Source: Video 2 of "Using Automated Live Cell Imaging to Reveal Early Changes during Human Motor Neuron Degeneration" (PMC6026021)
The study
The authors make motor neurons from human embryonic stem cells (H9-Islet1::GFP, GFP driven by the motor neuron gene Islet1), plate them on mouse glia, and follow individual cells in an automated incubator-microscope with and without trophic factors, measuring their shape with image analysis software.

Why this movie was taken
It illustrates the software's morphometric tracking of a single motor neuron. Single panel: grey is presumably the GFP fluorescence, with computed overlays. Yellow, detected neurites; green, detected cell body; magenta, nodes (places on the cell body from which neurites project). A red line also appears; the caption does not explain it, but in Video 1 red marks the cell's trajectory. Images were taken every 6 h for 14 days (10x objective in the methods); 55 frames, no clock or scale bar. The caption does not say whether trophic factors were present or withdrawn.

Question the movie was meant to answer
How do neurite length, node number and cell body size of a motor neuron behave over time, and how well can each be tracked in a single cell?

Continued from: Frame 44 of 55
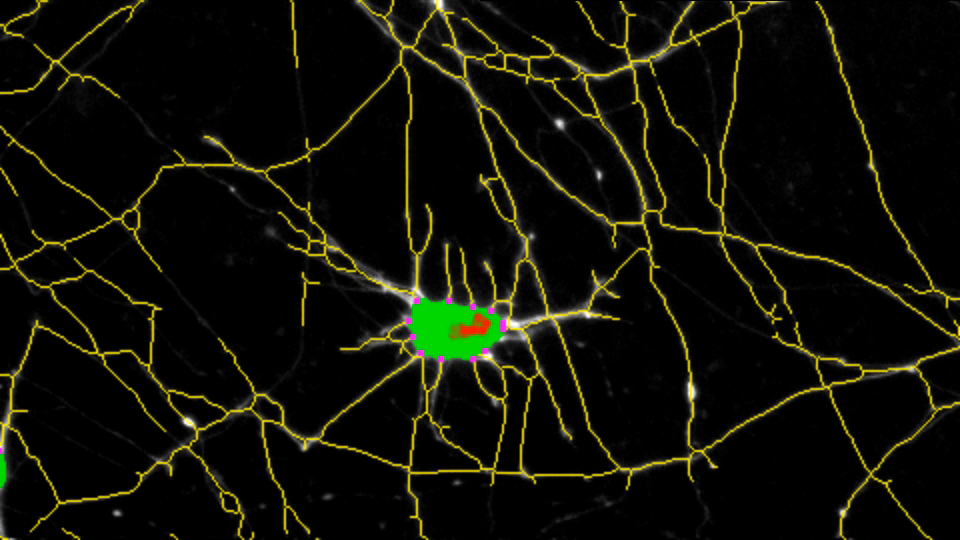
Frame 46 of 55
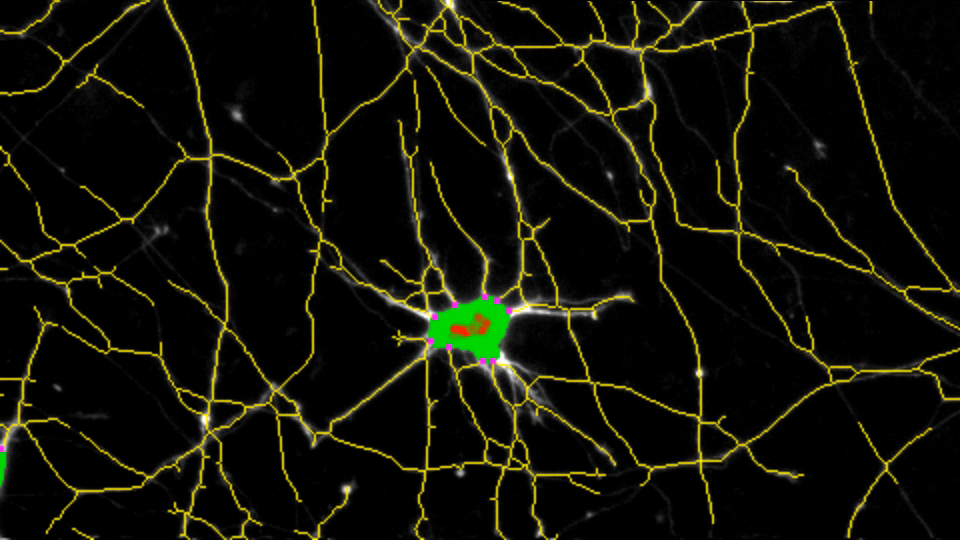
The motor neuron opens a new major outlet between its lateral neurite and the side opposite the trunk, while its stretched soma relaxes. By 264 h a neurite with a swollen end extends more than a soma width there; by 270 h it is a bright, splayed tuft, probably as microtubules and cargo enter several actin-led sprouts. The trunk bundle dims and shortens, then recovers by 270 h. The lateral neurite reduces to one blunt-tipped shaft, then forks. Among the trunk-side sprouts, some now reach well over a soma width.

The soma shortens, mainly by drawing in its trunk-side end, and bulges toward the new tuft, consistent with redirected tension; its modestly smaller outline does not establish atrophy.

A foreign axon, led by a bright tip that is probably its growth cone, advances about three soma widths into view by 264 h and spans the field by 270 h. A large bead on a thin fibre shrinks and shifts slightly along it while the fibre stays continuous, favouring cargo over degeneration.

Nodes fall from eleven to nine, but the tuft's many branches receive only two.

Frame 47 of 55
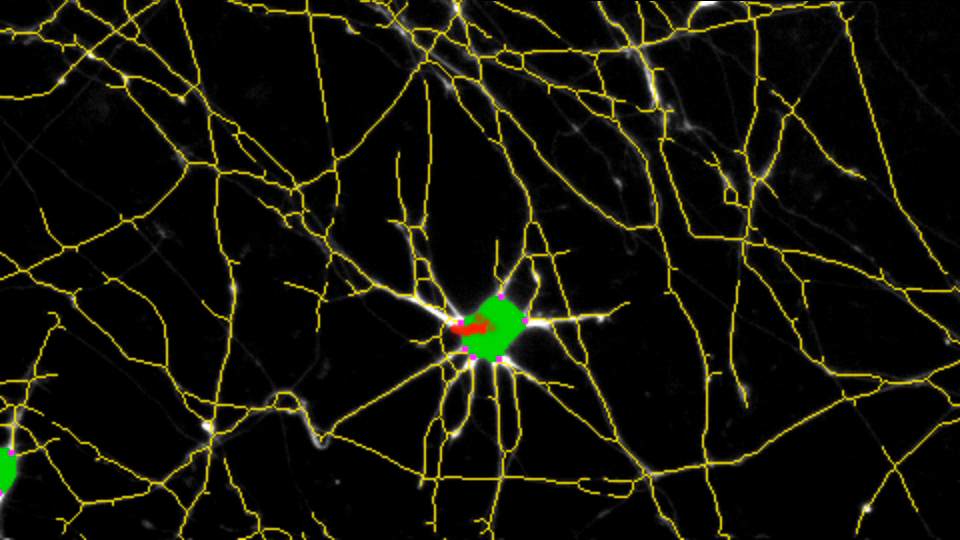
The motor neuron gathers its splayed growth into fewer, better-defined neurites as its soma becomes compact again. Within 6 h the bright tuft resolves into one smoothly tapering neurite that meets the axon bundle and slender processes beside it, while a new blunt-tipped neurite emerges next to them. Probably sprouts that gained microtubules survived while others withdrew or bundled. The lateral neurite loses its fork, and one long trunk-side sprout is reduced to a short strand.

The soma withdraws its end away from the lateral neurite by about a third of its width, beyond the field shift. Dark space replaces it, so this is real rounding, consistent with changed tension; it does not establish atrophy.

A foreign process descends more than two soma widths with a bright tip. The bead on the thin fibre is gone while the fibre persists, further favouring cargo.

Nodes fall from nine to six, partly because neighbouring neurites now share nodes, so this is not equivalent neurite loss.

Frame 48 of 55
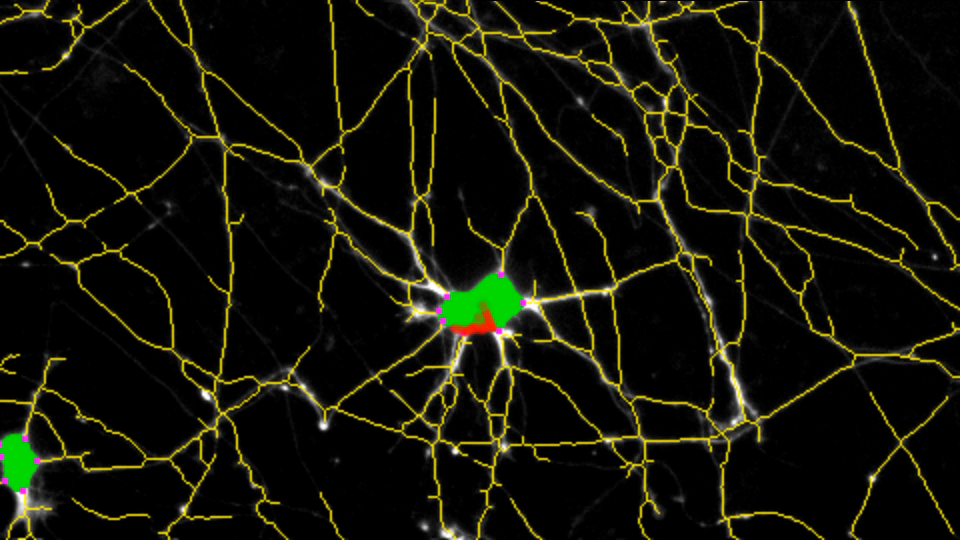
The motor neuron rewires its arbor while pulling its soma out again. The tapering neurite that looked consolidated has lost its own root, leaving a short stub. A bright branch from the lateral neurite's base now runs to the same axon bundle, so the older shaft either slid and zippered onto it or retracted as another replaced it. The slender processes nearby resolve into two thicker stems, probably by bundling or cargo filling. One trunk-side sprout shrinks to a stub.

Relative to its surroundings, the soma's end away from the lateral neurite extends by about a third of its width, beside bright neurite bases. This reverses the recent rounding and further argues against atrophy, although the outline may include those bases.

A bright foreign process now reaches the axon bundle along a pre-existing fibre's route, probably by fasciculated growth. The second motor neuron moves slightly inward.

Nodes stay at six despite this turnover. The lateral neurite's bright end barely advances, so its traced link to the foreign process is uncertain.

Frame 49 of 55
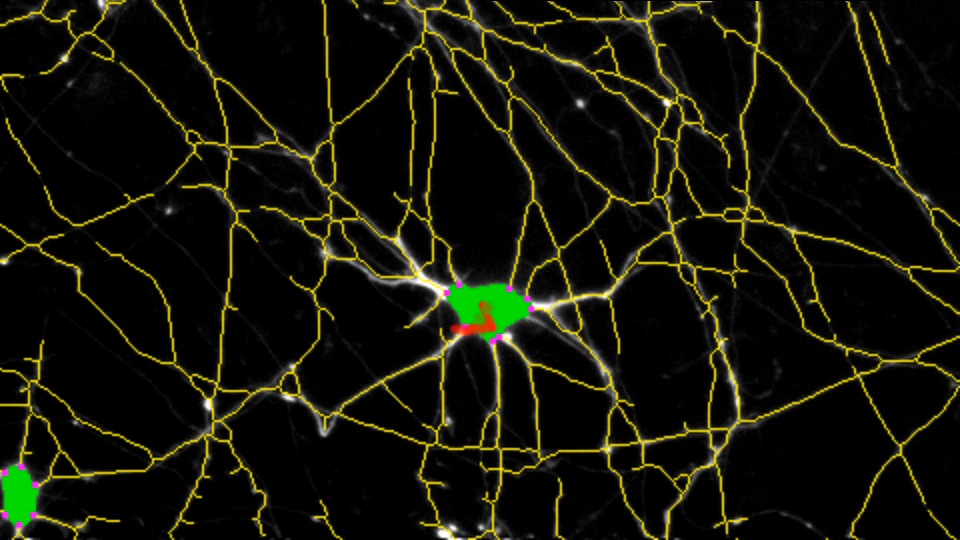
The motor neuron consolidates its splayed branches into fewer, thicker neurites and pushes its lateral neurite outward. That neurite's bright end, barely advancing before, now bends and continues for most of a soma width to the foreign fibres, so the earlier uncertain link looks more real, although a synapse cannot be inferred. On the other side, the trunk base thickens and brightens while the neighbouring bushy tuft dwindles to a faint strand, probably as microtubules and cargo favour the surviving branches.

Toward the axon bundle, one thick stem thins and the other separates into two. The branch from the lateral neurite's base now appears as two strands, one rooted directly on the soma, favouring sliding and zippering over replacement.

The soma's trunk-side bulge flattens, with little displacement or shrinkage. The bright foreign process appears to continue about a soma width past the bundle, and the second motor neuron slides along the edge. Nodes rise from six to eight, partly because roots separate, so this is not purely sprouting.

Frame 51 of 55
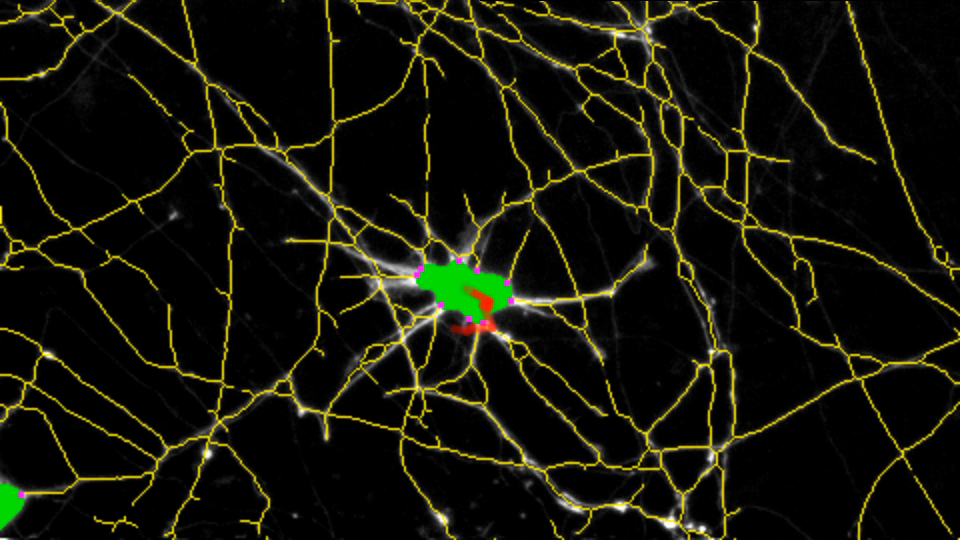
A fast-growing process, probably a foreign axon, sweeps past the tracked motor neuron while that neuron re-splays its trunk. By 294 h it passes the trunk base and bends beneath the soma, ending in a bright, blunt tip that is probably a growth cone. By 300 h the tip is gone and a continuous fibre runs about two soma widths farther, apparently following the axon bundle. It crosses the tracked cell's processes, so an origin from its trunk cannot be excluded.

The thick trunk breaks into shorter strands by 294 h, then regains bright roots and a broad, veil-like sprout, probably actin-rich, by 300 h. Meanwhile the soma shifts about a quarter-width toward the trunk, as the lateral neurite's bend stays put and its shaft lengthens, suggesting tension. That neurite now ends bluntly short of the foreign fibres, so the link I favoured was temporary or only a crossing.

The soma does not shrink and nodes rise only from eight to nine; the passing process inflates traced length.

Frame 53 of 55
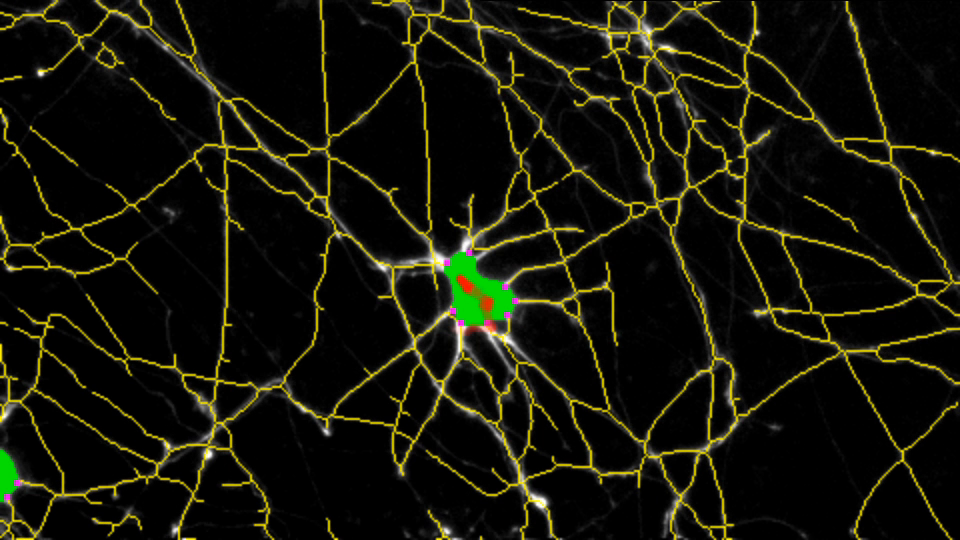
The motor neuron briefly turns its veil-like sprout into a major process, then withdraws it and compacts its soma. By 306 h the soma bulges into the sprout's base and a thick, bulb-tipped neurite reaches about one soma width beyond it, probably as microtubules and cargo enter an actin-rich protrusion. By 312 h only a bright stub remains there, with thinner neurites fanning out beside it.

Meanwhile the trunk-side end of the soma pulls in by about a third of its width, and the lateral neurite loses its bent end, so tension on both sides may have eased. New bright roots fan toward the axon bundle. The smaller outline resembles earlier reversible rounding and does not establish atrophy.

The passing process brightens by 306 h, then dims and ends in a large bright swelling as the beaded fibres beyond it fade. Retraction or cargo redistribution could explain this.

Nodes hold at nine, then fall to eight, barely registering the turnover.

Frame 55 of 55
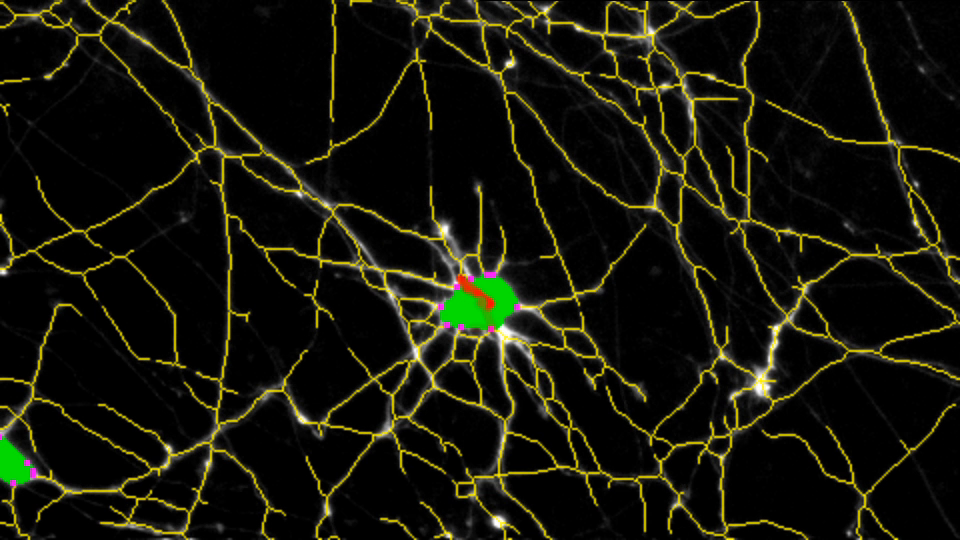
The motor neuron remodels to the end, pulling its narrow soma extension in and building, then dismantling, another major process. By 318 h the extension gives way to a thick neurite, so the earlier soma outline probably included a neurite base. Across the soma, the lateral neurite, thin and blunt at 312 h, becomes a thick, bright fork with one arm reaching the far fibres again, probably filled by microtubules and cargo, but by 324 h it is slender once more. A swollen-tipped process then stands near the former extension, and bright roots fan beneath a broader soma.

The passing process's swelling shrinks and drifts over half a soma width, which does not separate retraction from cargo. Another fibre, probably foreign, suddenly shows a bright, splayed end by 324 h, perhaps a growth cone.

Nodes fall from eight to six, then reach nine. The soma outline dips at 318 h and recovers within 6 h. Over two weeks this cell shows turnover without sustained atrophy or arbor loss, though trophic status remains unknown. The soma is tracked most reliably; nodes fluctuate with detection, and traced length is dominated by the shared network.

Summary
A motor neuron's soma supplies protein and membrane that motors carry along microtubules, while actin-rich growth cones extend or retract its neurites. Glia provide the surface and secreted support. Here, an Islet1::GFP motor neuron appears at about 30 h, by migration, focus change or rising reporter. By 42 h it extends two dominant opposing neurites. It then builds a forked trunk (84–126 h), outlasting a rival neurite that was equally thick at 102 h and gone by 114 h. Both trunk branches shorten by 138 h; one regrows by 144 h, but the cell is radially multipolar by 162 h. From about 192 h it repeatedly sprouts, thickens and prunes neurites, often within 6–12 h, probably as microtubules and cargo enter some sprouts and others collapse. Its soma shifts and stretches, perhaps under neurite tension, and rounds again, notably at 252–276 h. Meanwhile axons from other neurons enter from about 48–66 h and form a dense network around it. At 324 h the cell still has a broad soma and many neurites, without sustained atrophy or arbor loss.

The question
The movie answers partly. Soma size is tracked best: the outline fluctuates, peaks at 258–264 h and is about 1.6 to 2 times larger at 324 h than at 168 h (frames 29, 44, 45, 55). The same cell's fluorescence without outlines also enlarges, although brightness and included neurite bases exaggerate it. Nodes rise from two at 42 h (frame 8) to about six at 168 h and nine at 234 h, peak at eleven or twelve at 258 h (frame 44), fall to six at 276 h, and end near nine. Some of this is sprouting; shared or missed roots account for much of the rest. Single-cell neurite length is not answered: tracing misses dim neurites early (frame 7) and later merges foreign axons (frames 40–55). Trophic status is unstated. In the study's four-condition movie (Video 3), the traced network keeps growing with trophic factors but, after withdrawal, falls to about a quarter of its 84 h level by 324 h. This field keeps gaining traced neurite to the end, so it resembles the supported condition, but that is an inference.

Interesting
First, the neuron drops a thick rival neurite, shortens and partly rebuilds its trunk, and keeps exchanging major neurites. Other developing neurons pass through a multipolar state in which competing neurites fluctuate as actin waves direct microtubule-based transport (PMC4805541); this cell may be in a prolonged version, with delayed or reversible axon commitment. I am confident of the turnover, but not of polarity, because an axon may go untraced. Sparse labelling with ankyrin-G and MAP2 staining would test it.

Second, the soma often shifts or elongates toward thickening neurites (126, 240 and 258 h) and rounds at 276 h, suggesting that neurite tension positions it. In migrating neurons, membrane tension from leading-process extension induces soma movement (PMC11790904). Confidence is moderate for the movements, which persist after allowing for field shift, and low for the cause. Laser-cutting one neurite should make the soma recoil; myosin II inhibition should reduce these movements.

Third, swellings and beads come and go without fibre loss: one beside the soma probably merges into it by 240 h, and a bead shrinks on an intact fibre before vanishing by 276 h. They may be moving or stalled cargo rather than early degeneration. Confidence is moderate that they are reversible, low for their content. Minute-scale imaging of mitochondria and tubulin, with and without trophic factors, would distinguish these.

